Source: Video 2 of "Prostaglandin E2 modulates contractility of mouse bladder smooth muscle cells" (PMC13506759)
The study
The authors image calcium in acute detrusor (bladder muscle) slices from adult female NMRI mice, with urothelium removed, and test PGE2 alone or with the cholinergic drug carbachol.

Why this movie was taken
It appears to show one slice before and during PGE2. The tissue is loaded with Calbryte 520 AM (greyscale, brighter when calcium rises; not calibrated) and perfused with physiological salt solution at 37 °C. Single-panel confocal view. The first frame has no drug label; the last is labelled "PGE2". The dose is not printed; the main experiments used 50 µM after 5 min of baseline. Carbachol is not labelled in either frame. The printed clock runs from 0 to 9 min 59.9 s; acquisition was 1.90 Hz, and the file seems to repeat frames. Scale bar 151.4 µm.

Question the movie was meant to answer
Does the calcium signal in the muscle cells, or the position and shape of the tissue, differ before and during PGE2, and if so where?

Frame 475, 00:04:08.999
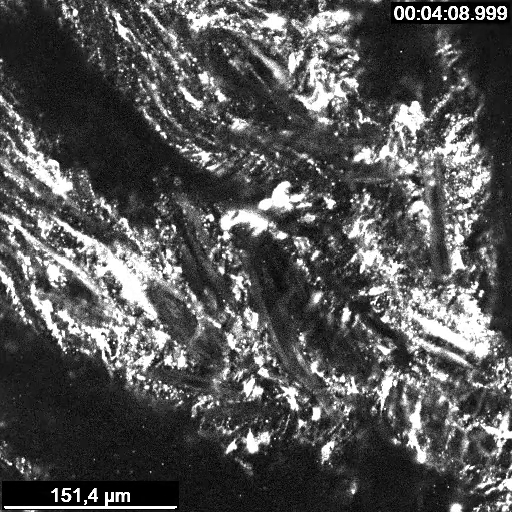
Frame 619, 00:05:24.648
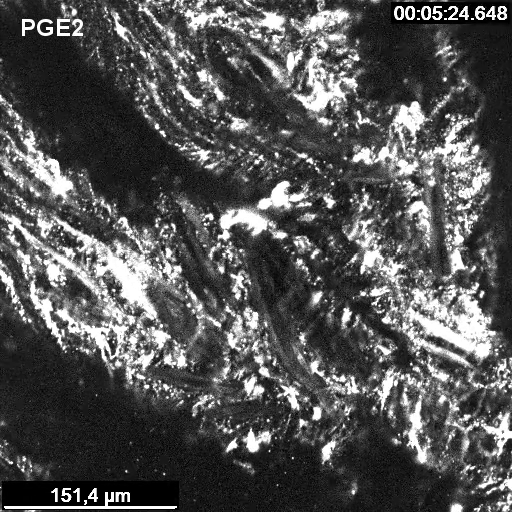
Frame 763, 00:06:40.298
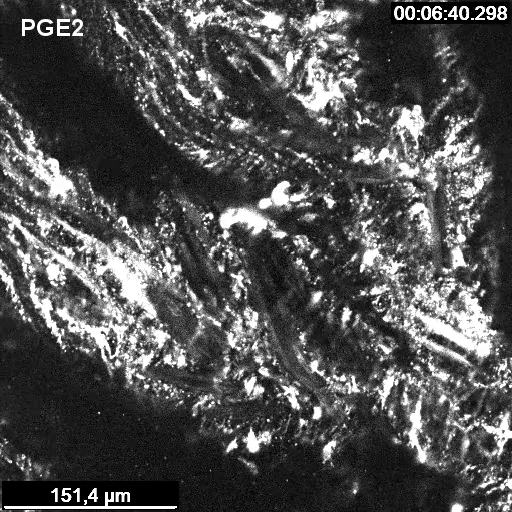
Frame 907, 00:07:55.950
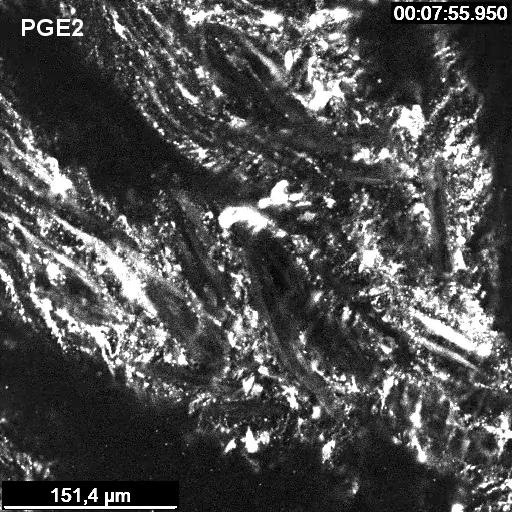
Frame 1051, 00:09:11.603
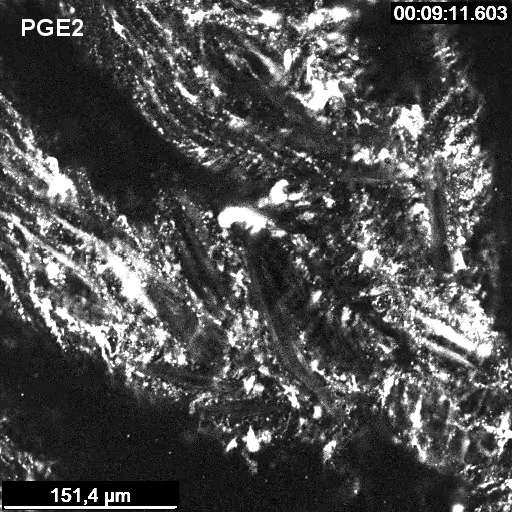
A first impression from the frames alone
The only long calcium event is also the only clear contraction: duration may decide whether a cell shortens. Seen: the strand brightens strongly at about 5:55. Its lower end starts moving about a second later, the strand shortens by roughly a third, and calcium signal and length recover together over more than a minute (bright at frames 686 and 719, still raised at 752, near baseline by about 817-830). Nearly all other flashes here last 1-2 s and shorten nothing visible. Known: calcium-calmodulin activation of myosin light-chain kinase takes time, so brief spikes can be mechanically weak. Inference: this may be a different kind of event (burst firing, store release or calcium-sensitised contraction), not simply a bigger flash. PGE2 through EP1, EP3 or FP could favour it, but one event cannot show that.

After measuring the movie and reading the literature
Long calcium rise accompanies one bladder cell's contraction
In one mouse bladder muscle cell a calcium rise lasting tens of seconds came with a shortening of about 24%, but a brief flash in the same cell half a minute earlier also gave about 7%, while six brief flashes in the neighbouring cell gave none.

No vehicle recording, inert dye, drug or second long event exists here, so cause and mechanism are untested. What follows is one event in one cell, with comparisons.

The event is real. About 54 s after the PGE2 label (frame 573), the left of two cells in the right-hand strand lights up along its length at frame 677. One decoded frame later the ends of the strand converge, reaching 24% shortening at frame 711 against 0.2 px noise. Tissue at both ends is drawn inward; drift and splicing do not explain it.

Two parts of the first reading need changing. Calcium and length do not recover together. Calcium peaks within 2-4 s, falls to about 1.5 times rest, and is at baseline near frame 767, with the strand still 11% short; length never fully returns. Calcium falling before relaxation is normal in smooth muscle (established knowledge). Nor is this the only contraction: the same cell gave a brief flash at 627 and shortened by 6.9%, where quiet periods never exceed 1.5%. Smaller movements occurred at baseline.

One part is strengthened. In the neighbouring cell 6 of 6 scorable brief flashes gave no shortening. So most brief flashes here are mechanically silent, but not all.

Is the long signal squeezed dye? The neighbour is a useful internal control, carried by the same movement. In the upper zone it stays flat, though it reports its own flashes, so the long signal there is probably genuine. In the lower zone it rises 1.7-1.9 fold in step with length, so late brightness at the lower end should not be trusted. Two other zones, contaminated by bright tissue, returned to baseline early.

Does duration decide shortening? Within the left cell, upper-zone peaks are similar (1.73, 2.01), integrals differ 5-12 fold and shortening 3.5 fold. Against this stand n = 2, unequal lower-zone peaks, 1.05 s sampling, and the neighbour's 913 flash, with a larger integral than the brief left-cell flash and no shortening. Duration may grade shortening in this cell; cell identity or mechanical coupling matters at least as much. A separate class of event is not needed.

The paper reports local contractions in 6 of 10 preparations and unchanged median duration, without pairing calcium and length. No figure could be opened. Video1 cannot test this. Duration-dependent force is stated for uterine muscle, local bladder contractions are known. I rate this a single-cell illustration of a known kind. The next step is calcium integral against length for every flash in the six contracting preparations at full rate.

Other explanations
1. Cell identity: this cell is strongly coupled to the tissue or more contractile, and its neighbour is not, so duration is secondary: about 30%. For: left cell shortens in 2 of 2 clear flashes including a brief one, neighbour in 0 of 6. Against: within the left cell the long event shortens 3.5 times more.
2. Amplitude, not duration, sets shortening: about 15%. For: lower-zone peaks 2.9 vs 3.8, brief peak may be undersampled. Against: upper-zone peaks similar.
3. A distinct class of event (store release, sensitised contraction), as the first reader suggested: about 10%. For: much longer than any other rise found in this cell; length stays short after calcium falls, with a residual 6-7%. Against: the earlier brief flash also contracted the cell; slow relaxation is normal (established knowledge). No drug tests it.
4. Movement or compression makes the late signal: about 15% for the whole late phase, under 3% for the first 10 s. For: in the lower zone the neighbour rises to 1.7-1.9 in step with length; the upper-zone plateau near 1.5 also coincides with maximum shortening. Against: neighbour flat in the upper zone; calcium leads.
5. Passive pulling of the strand: under 5%. Both ends converge (top +10 px, bottom -15 px) and this cell brightens first.
6. PGE2 caused it: cannot tell. It began 54 s after the label, but smaller movements occurred at baseline.
(1-3 compete over what sets the size; 4-6 are separate questions.)

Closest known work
Nearest: PMC13506759 (source, opened): local contractions under PGE2 and brief calcium events in the same preparation. Left as new: one cell's calcium paired with its length over time, a long event, and a brief event in the same cell.
PMC7021722 (opened in part): same slice method; tissue displacement with carbachol, not single-cell shortening against duration.
PMC6335571 (opened in part): bladder-wall micromotions, localised contractions and elongations; no calcium in the passages read.
PMC13134435 (opened in part): review of detrusor spontaneous activity; no duration-shortening test in the passages read.
PMC3084699 (opened in part): uterine model; abstract states that action potentials of varying duration and form determine calcium-dependent force. Same principle, different organ.
PMC6061979 (opened in part): mouse detrusor model; one spike type usually occurs in bursts. Makes a fused burst plausible only.
PMC13752544 (opened in part): PGE2 urinary-tract review; passages read did not address it.
PMC1285364 (abstract opening only): highly cooperative phosphorylation-force relation in rabbit bladder.
PMC2790264 (Heppner 2009) could not be opened.

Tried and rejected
A general calcium-integral rule was rejected: the neighbour's 913 flash (integral 2.40 s) gives no shortening, the left cell's 627 flash (1.16 s) gives 6.9%. The fixed-line lower zone was rejected after frame 690 because the cell shortens out of it. Zones u 0.24-0.34 and y 206-222 went to or below baseline by about 695, against a long plateau; they are contaminated by bright granular tissue but remain counter-evidence. Counting 67 as a flash of the same cell was rejected on viewing; 105 is uncertain. Long entries of the automatic survey are not usable as calcium events because drift, translation and this contraction produce them. The population displacement test is weak, since flashing pixels can bias block registration. No repeated frames among those decoded.

